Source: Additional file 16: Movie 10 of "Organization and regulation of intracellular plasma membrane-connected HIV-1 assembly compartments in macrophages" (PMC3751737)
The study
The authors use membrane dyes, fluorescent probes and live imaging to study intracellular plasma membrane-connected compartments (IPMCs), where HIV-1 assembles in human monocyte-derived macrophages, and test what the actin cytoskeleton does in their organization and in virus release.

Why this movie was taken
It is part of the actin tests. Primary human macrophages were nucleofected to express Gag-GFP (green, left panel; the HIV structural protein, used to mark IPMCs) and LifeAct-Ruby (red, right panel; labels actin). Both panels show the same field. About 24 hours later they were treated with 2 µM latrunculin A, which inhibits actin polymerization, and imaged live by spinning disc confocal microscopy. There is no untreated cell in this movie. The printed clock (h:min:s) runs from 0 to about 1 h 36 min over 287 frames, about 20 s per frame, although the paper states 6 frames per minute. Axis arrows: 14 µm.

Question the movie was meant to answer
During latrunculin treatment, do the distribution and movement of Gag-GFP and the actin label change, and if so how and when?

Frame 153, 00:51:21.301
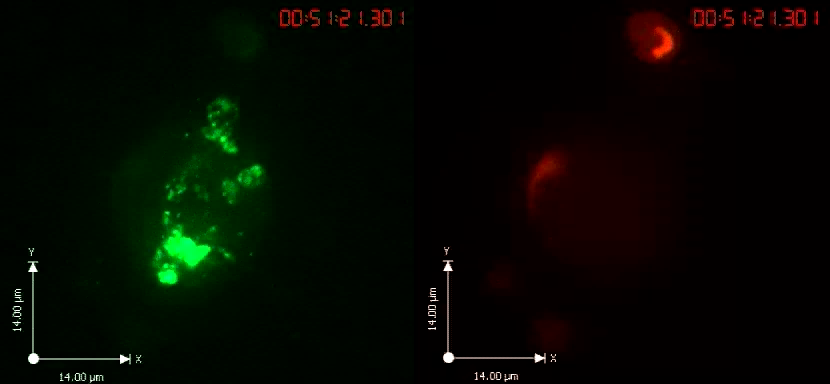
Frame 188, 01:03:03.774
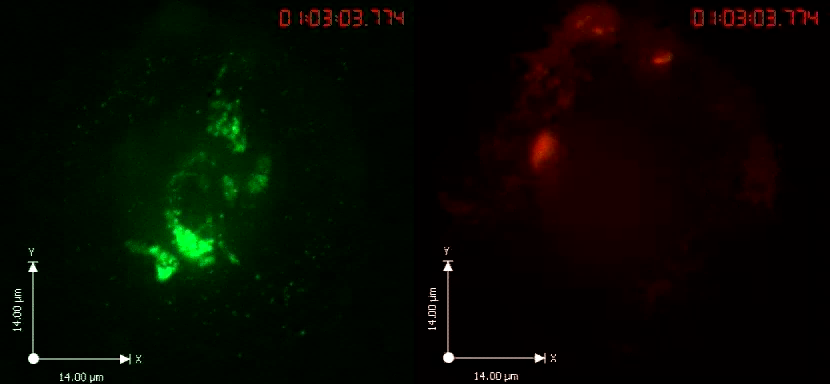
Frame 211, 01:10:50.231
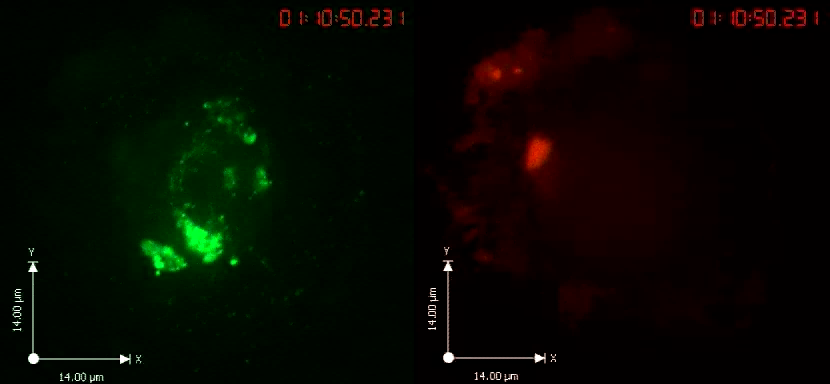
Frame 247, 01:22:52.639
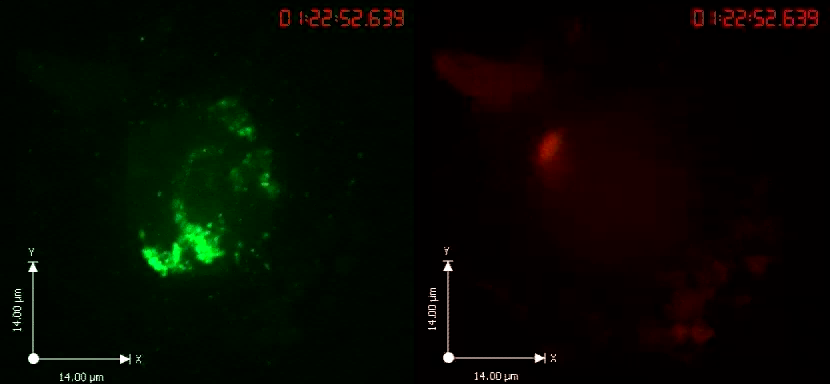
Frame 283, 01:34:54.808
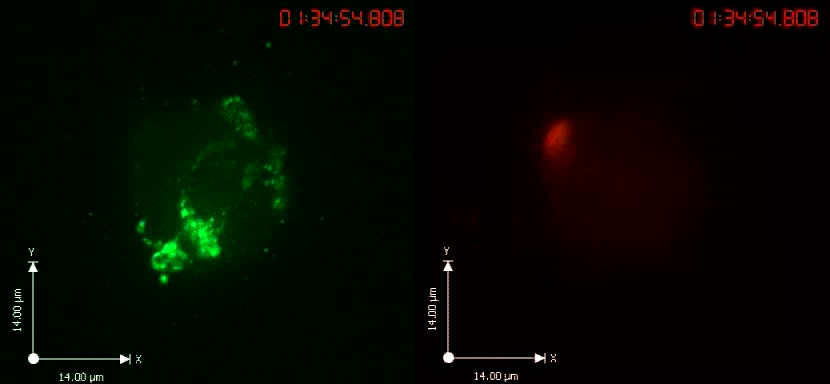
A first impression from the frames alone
A new LifeAct crescent condenses onto one end and lasts as a cap after ventral actin is gone. Seen: a LifeAct crescent about 9 µm long appears along the cell body from about 45 min. It then collapses towards one end rather than its midpoint, and its centre shifts roughly 4 to 5 µm along the body edge. By about 55 to 63 min it is a cap about 5 µm long, still present at 96 min. Ventral foci were lost by 17 min and never return. Known: latrunculin removes fast-turnover filaments, and residual cortical actin can gather into myosin-containing clusters. Inference: this is a stable, crosslinked, contractile remnant, with the end it collapses onto acting as an anchor. Its late appearance, about half an hour after podosome loss, is not explained by the background.

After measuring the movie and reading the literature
Leftover actin gathers into one lasting cap
In the one macrophage filmed, about 45 minutes into treatment with a drug that blocks actin assembly, an arc of actin label appeared on one side of the cell, drew in toward one end within about ten minutes, and stayed as a small bright cap until the movie ended.

What cannot be tested comes first. This is one cell, in one focal plane, with no untreated LifeAct cell, phalloidin, myosin marker or photobleaching. Contraction, crosslinking, anchoring and dependence on the drug are therefore inferences.

The structure itself is real, in 1 of 1 cells. At one edge of the rounded body, on the side with least Gag, red signal stayed within about 5 grey levels of the body glow at sampled frames 37-129, then rose from about 45 min. A mirrored window stayed near zero. The peripheral sheet was still in view when brightening began; the plane changed at frame 138, sharpening the arc. When the sheet returned at 60-77 min the cap was still bright. An earlier cap higher in the cell cannot be excluded.

The arc first lengthened as its upper end advanced about 2.7 µm. Over the next 4-5 min the lower arc dimmed from 50 to 12 grey levels while the upper part brightened from 66 to 100, and the lower end drew in 3-4 µm at all six thresholds. It then remained a cap about 4 µm long until 96 min.

Three measurements count against the simplest reading of a shrinking, anchored remnant. At fixed grey levels the arc shortened only 17-19%; half-maximum length exaggerates the collapse. The upper end also moved 1.0-1.8 µm. Total signal rose by about a fifth during the change and roughly doubled later before falling. The safe statement is redistribution toward one end with net gain; recruitment plus loss explains it as well as contraction.

The diffuse green label was only 1.04-1.33 times its surroundings, against 1.9-3.8 for red, so thick cytoplasm is unlikely. Of two rounded peripheral bodies examined, one had a crescent that shrank and one did not, so generality even within this cell is not shown.

The source paper shows the cap, unremarked, in the 60 and 96 min panels of Figure 6F, and describes only visible actin changes and nuclear accumulation. Untreated cells in Figure 5 have a rim around the whole cell, not a cap. Nuclear actin is less likely here, because the object begins as a thin edge arc and ends smaller than the phalloidin-bright nuclei.

The nearest paper opened, PMC9678364, shows latrunculin condensing actin rings into central clusters in T cells. What remains new is the late, eccentric, lasting position in one macrophage: a new case of a known kind, of modest interest.

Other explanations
1. Tilt or movement through the single focal plane of a patch already present higher up (about 20%). For: focus jump at 138, later intensity swings, rising total signal. Against: brightening precedes the jump; redistribution continues at apparently stable focus (140-150); cap visible later with the sheet in view. Not excluded.
2. Loss at the lower end plus new recruitment at the upper end, without contraction (about 25%, overlaps the best explanation's redistribution). For: lower arc falls, upper rises, total grows. Against: nothing decisive; needs photobleaching or myosin inhibition.
3. Actin or LifeAct in the nucleus, reported by the paper for latrunculin (about 5-8%). For: bright eccentric phalloidin bodies in Figures 6A,B and S4, DAPI overlap in S3. Against: starts as a thin edge arc and ends about 4 µm long, smaller than those roughly 10 µm bodies. No DNA label here.
4. Fold or thick cytoplasm (under 5%). Against: green 1.04-1.33 times surroundings; Gag-GFP is an imperfect volume marker.
5. Bleb or lamellar fragment joined to the body (about 10%, overlaps). For: neighbouring crescent. Against: no fragment seen travelling in; the other rounded body lacked a crescent.
6. LifeAct-Ruby aggregation or filament stabilization (about 5%). No second actin probe.
7. Display scaling or repeated frames: rejected.
Percentages overlap and are judgements.

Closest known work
Nearest opened: PMC9678364 (latrunculin passages): in live Jurkat T cells latrunculin A makes actin rings condense centripetally into clusters, explained by reduced treadmilling against myosin contractility. Same: residual actin condenses when turnover is inhibited. Left as new here: a single eccentric edge cap, appearing at about 45 min and lasting to 96 min, in one rounded human macrophage.
PMC5584170 (abstract only): yeast actomyosin rings cluster without polymerization.
PMC5802837 (opened by keyword): actomyosin symmetry breaking in human macrophages; latrunculin only in immunoprecipitation in passages read; no cap.
PMC5708734 (abstract only): cortical actin clusters with Lifeact.
PMC10043271 (opened by keyword): model cortex; only reference-list hits.
Ten searches of titles and abstracts found no late eccentric latrunculin cap in macrophages; absence from that index is weak evidence.

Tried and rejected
Conserved-signal contraction: suggested by half-maximum objects (40.5k to 43.9k) but not upheld by the fixed window (54k to 65k, then 128k). A 45% shortening: mostly a relative-threshold effect; 17-19% at fixed levels. Strictly fixed upper end: not upheld, it moves 1.0-1.8 µm in the lab frame. Bleb crescent as replicate: length fell from 4.2 to 1.6 µm but signal also fell from 108k to 12k with focus changing, and a second rounded body has none. Display rescaling and duplicate frames rejected. Red-threshold body centre was unstable with the lamella in view, hence the lab-frame repeat. Searches for cortical breakage, uropod caps, residual actin poles and nuclear actin gave no direct match.

